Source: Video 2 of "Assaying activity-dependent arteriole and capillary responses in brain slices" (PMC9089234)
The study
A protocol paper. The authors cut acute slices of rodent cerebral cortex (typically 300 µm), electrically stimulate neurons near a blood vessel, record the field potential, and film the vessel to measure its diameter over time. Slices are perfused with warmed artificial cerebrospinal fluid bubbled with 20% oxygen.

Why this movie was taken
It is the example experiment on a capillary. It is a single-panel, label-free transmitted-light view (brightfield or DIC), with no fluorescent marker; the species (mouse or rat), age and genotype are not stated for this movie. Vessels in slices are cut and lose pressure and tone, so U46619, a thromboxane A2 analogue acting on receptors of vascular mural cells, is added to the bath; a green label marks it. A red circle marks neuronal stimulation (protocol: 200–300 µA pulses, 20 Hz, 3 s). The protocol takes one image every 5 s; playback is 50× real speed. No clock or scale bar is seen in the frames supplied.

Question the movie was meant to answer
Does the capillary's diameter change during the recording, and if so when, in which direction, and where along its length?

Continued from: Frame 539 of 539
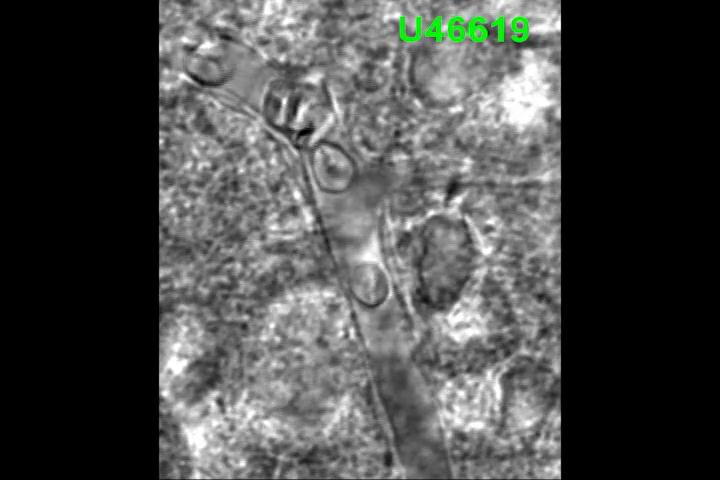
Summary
In brain capillaries generally, contractile pericytes can narrow the endothelial tube, and messengers from active neurons can relax them. At baseline (frames 1–90) this capillary was open and steady, and its red cells only jostled, as expected without blood pressure. U46619, marked from frame 91, should activate thromboxane receptors on mural cells. The neck above the side branch began to narrow within about 50 frames, the trunk followed from about frame 175 to 215, and the constriction levelled off from about frame 240 to 270. Red cells were meanwhile pushed down the trunk. Stimulation was marked from frame 335 to 350. The cells jumped down the trunk at its onset and reversed as it ended, and from about frame 355 the walls moved apart. Width was back near baseline by about frame 520, with U46619 still marked and the red cells coming to rest.

Times are frame numbers, because the frames carry no clock. At 5 s per image and 50× playback, one frame is about 1.7 s.

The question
Yes, the capillary's diameter changes twice. It narrows in U46619: by about 26% at the neck, 17% beside the dark cell body and 9–12% in the lower trunk. It then dilates after stimulation, starting in the trunk about 30–40 s after the mark appears. By frame 397 the trunk has regained half or more of its lost width and the neck about 40%; by frame 521 both are at baseline, the neck last. A focus correction at frame 236 returns the tissue close to its opening plane with the wall still inward, and most of the movement is gradual while nearby tissue stays put, so refocusing does not explain it. The flat calibre before stimulation makes a spontaneous change less likely, but with one stimulation and no control, the movie cannot prove that neuronal activity caused the dilation.

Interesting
1. Red-cell movement reverses around the end of stimulation, just as the walls begin to part: down the trunk from before frame 335 to about 349, upstream from about 350. A widening lumen would draw fluid in, but local walls were still during the downward jump, so another vessel must have pushed. In the study's arteriole movie, the vessel narrows in U46619, twitches further inward for a few frames near the end of the stimulation mark, then dilates; such a twitch upstream could push fluid through a capillary, although there it comes later than the jump seen here. The movement is certain; its cause is not. Imaging the connected branches together, with stimulation repeated under tetrodotoxin, would test this.

2. The wall opposite the branch splits into two contours around frames 235–335: the inner one moves inward while the outer ones stay fixed, and they lie closer together by 397. The inner wall may be pulled away from a fixed outer boundary, with a pericyte process bunching between them. I am fairly sure of the splitting and unsure of the pericyte. NG2-dsRed mice, a lumen dye and z-stacks would show which layer moves.

3. The dilation outlasts a brief stimulus by minutes with no re-constriction, and red cells remain stacked in the neck after it reopens. The first may mean that the U46619 response was fading; the second, that dilation does not clear a crowded site at low pressure. I have low confidence in both. An unstimulated slice held in U46619 for as long would test the first; pressurised capillaries or in vivo line scans the second.

